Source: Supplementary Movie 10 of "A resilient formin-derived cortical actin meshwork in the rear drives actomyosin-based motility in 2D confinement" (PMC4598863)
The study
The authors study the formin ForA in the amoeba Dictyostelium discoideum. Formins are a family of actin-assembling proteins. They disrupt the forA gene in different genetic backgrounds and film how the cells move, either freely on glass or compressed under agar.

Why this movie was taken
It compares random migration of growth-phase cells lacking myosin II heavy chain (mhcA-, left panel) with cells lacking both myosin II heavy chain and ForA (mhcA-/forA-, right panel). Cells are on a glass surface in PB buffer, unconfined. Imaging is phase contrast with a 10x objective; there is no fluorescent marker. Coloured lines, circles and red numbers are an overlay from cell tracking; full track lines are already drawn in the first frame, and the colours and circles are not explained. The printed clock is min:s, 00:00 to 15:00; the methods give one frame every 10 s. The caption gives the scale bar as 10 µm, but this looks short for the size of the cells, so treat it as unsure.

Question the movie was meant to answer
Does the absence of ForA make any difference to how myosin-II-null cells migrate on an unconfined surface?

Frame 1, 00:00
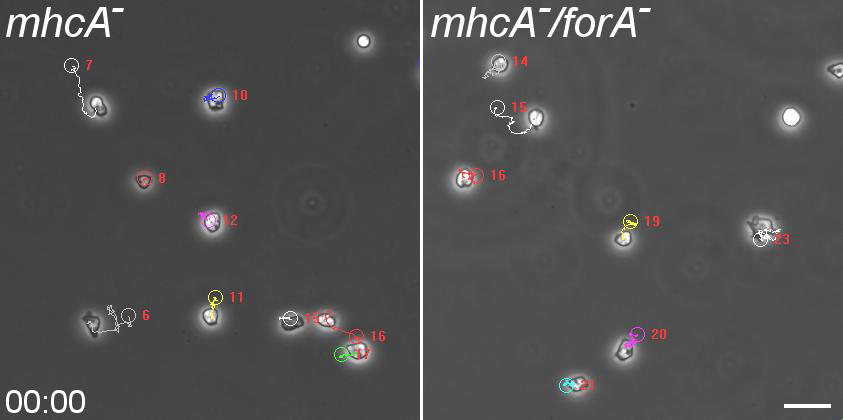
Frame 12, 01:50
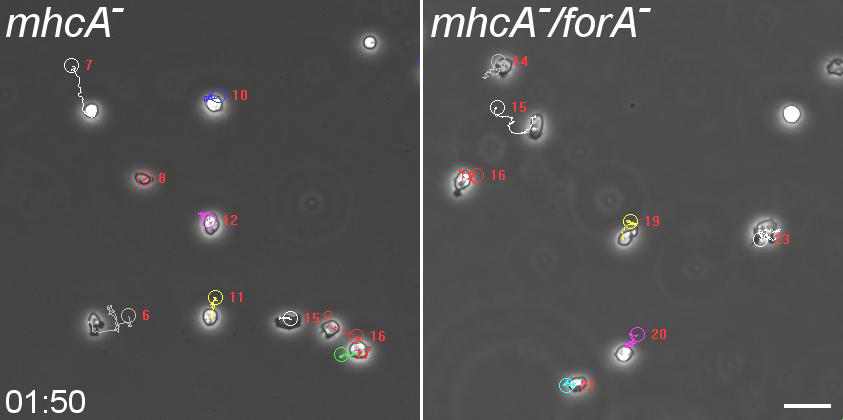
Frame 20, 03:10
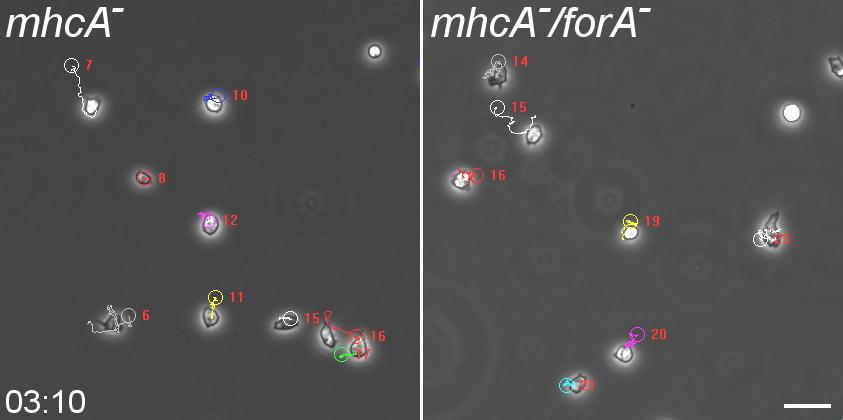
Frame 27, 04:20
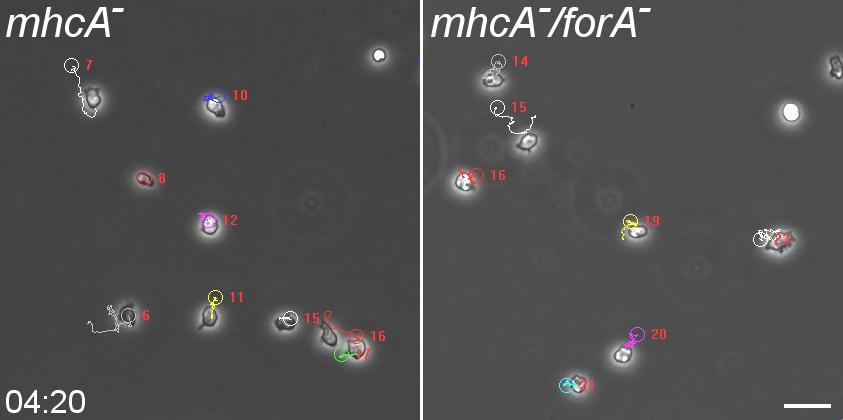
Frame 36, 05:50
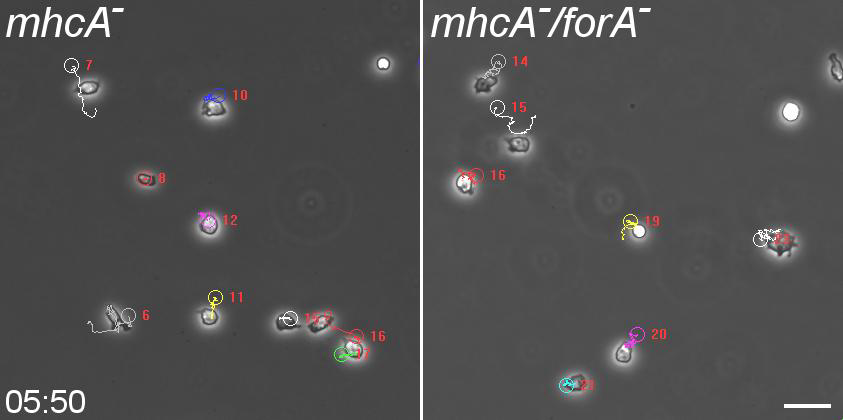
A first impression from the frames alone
Cells make out-and-back excursions, so movement may be caged by old contacts rather than merely slow. Seen: cell 14 creeps away until about 07:20, then returns much of the way by 15:00. Cell 23 shifts to one side until about 05:00-05:50 and is back near its starting line by about 09:10. Cell 19 gains ground until about 07:40, then gives part of it back and makes no further net gain. The unnumbered mhcA- cell leaves its neighbour and returns. The notes treat reversal as a feature of single steps in cell 19, but these returns last minutes and occur in several cells. Established: myosin-II-null cells release their rear poorly. Inference: unreleased contacts may act as elastic anchors that pull cells back, giving anti-persistent rather than slow random movement. Mean speed would miss this, and ForA could change it without changing speed.

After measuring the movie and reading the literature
Cells that turn back move like random walkers
Some amoebae lacking myosin II wander out and partly back over 15 minutes, but short-memory random walking is enough to explain this in the 16 cells tracked; anchoring of every cell is disfavoured, while anchoring of some cells could not be tested.

The decisive test, imaging the attachments of these cells, cannot be done with this movie. What can be tested is whether their paths need an anchor.

The reader saw four cells lacking myosin II go out and come back, and proposed that unreleased contacts pull them home. I tracked 9 mhcA- and 7 mhcA-/forA- cells through all 91 frames. Two of the four named cells do move back and forth: cell 14, 28.5 px away by 07:30 and 12.7 px at the end, and the unnumbered mhcA- cell, which wanders repeatedly. Cell 19 gives back about a third. Cell 23 does not return: it shifts back sideways while sliding downwards, ending near its maximum distance. Eight of 16 cells end at 93% or more of their maximum distance.

Directions are correlated for about a minute and on average unrelated after three to four. Free walkers with 30-40 s of memory reproduce the 16 cells within their expected range: none of 16 is individually anomalous at P<0.05 on the low side, and seven returns fall within 2.5-8. The negative correlation in the four named cells (-0.20) is also typical of the four most-returning cells picked from free walkers (-0.15). In Movie 7, one of four wild-type cells, which have myosin II, returns similarly. Anchoring all 16, or 12 of 16, simulated cells makes the mean correlation more negative than observed in at least 99% of runs.

Several measurements do not favour my reading. Nine of 16 cells have slightly negative values, and two persistent cells raise the mean. The number of returns fits tethers as well as free walks. Spread and long-lag exponent are low for a free walk (P=0.09; clearly too low if memory is 60 s), and in mhcA- cells the exponent has P=0.034, uncorrected. Returns are slower than outward trips in three named cells, but not in the unnumbered one. Anchoring of about half the cells or fewer therefore remains possible, and I give it about 15%. No ForA effect was detected (P=0.24 and 0.82), with little power.

The paper compares speed; Fig. 6c plots tangled 15-min tracks without analysing their form. Growth-phase Dictyostelium is known to move almost as a Brownian walker, and starved myosin-II-null cells keep direction for about 5 steps against 15 in wild type. The returns seen here are most simply another view of that weak persistence. Seen: centroid paths of 16 cells. Untested: adhesion, rear release and pseudopod choice.

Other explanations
1. Elastic anchoring of all or most cells (the reader's general reading): about 4%. Mean autocorrelation speaks against it for 16 of 16 and 12 of 16 anchored; median, exponent and return number do not.
2. Anchoring in a subset, mainly mhcA-: about 15%. For: mhcA- exponent and spread are low; poor rear release without myosin II is established. Against: no significant single cell (0 of 16); no visible tether in cells 14 and 19 at this resolution; mean return speed is below outward speed in 3 of 4 named cells (px/min: 5.2/3.0, 3.2/2.2, 5.8/3.7), unlike recoil. But in the unnumbered cell the later movement is faster (6.6 out, 7.2 back; maximum 9.8, 13.0), and a viscous tether could be slow. 4 of 9 anchored is compatible with all five statistics.
3. Shape change moving the centroid: about 4% as the main cause. Excursions of 20-28 px are about a cell width; cell 14 nevertheless moves its whole footprint.
4. Drift or tracking fault: about 2%. No shared drift.
5. ForA changes caging: not supported. Exponent difference -0.33, permutation P=0.24; autocorrelation difference 0.03, P=0.82; 9 against 7 cells, so only a large effect would show.

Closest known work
PMC7877599 (opened, passages), nearest: Table 1 gives 5.2 persistent steps for starved myoII-null and 5.7 for vegetative WT, against 14.9 for starved WT. Same: weak persistence without myosin II. Differs: starved cells, pseudopods rather than centroids, no mhcA-/forA- strain (forAEH-null is pooled with racE-null).
PMC2920832 (opened, passages): 15-min Dictyostelium tracks pass from correlated to Brownian; growth-phase movement is nearly Brownian. Differs in strains.
PMC2668753 (opened, passages): sgc/pla2-null cells with 1.0 min persistence wiggle as in Brownian motion. Differs in mutation.
PMC8666840 (search result only): oscillatory Dictyostelium mode, a lead not opened.
Left as new: only centroid statistics for 9 mhcA- and 7 mhcA-/forA- vegetative cells, consistent with these papers. No report of adhesion-caged myosin-II-null Dictyostelium appeared in the searches; that is not proof of absence.

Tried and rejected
Printed tracks as data: offset from cells, circles mark ends. First overlay mask too broad, replaced in checks. Shuffled-direction return test: cell 14 P=0.09; cell 8 P below 0.01 for a 7-px movement, but spread not unusual (P=0.37). Return number as a discriminator: rejected, it fits tethers as well. Mean autocorrelation alone: rechecked because two persistent cells raise it; the median is uninformative. Negative autocorrelation of the four named cells: reproduced, then matched by selection.

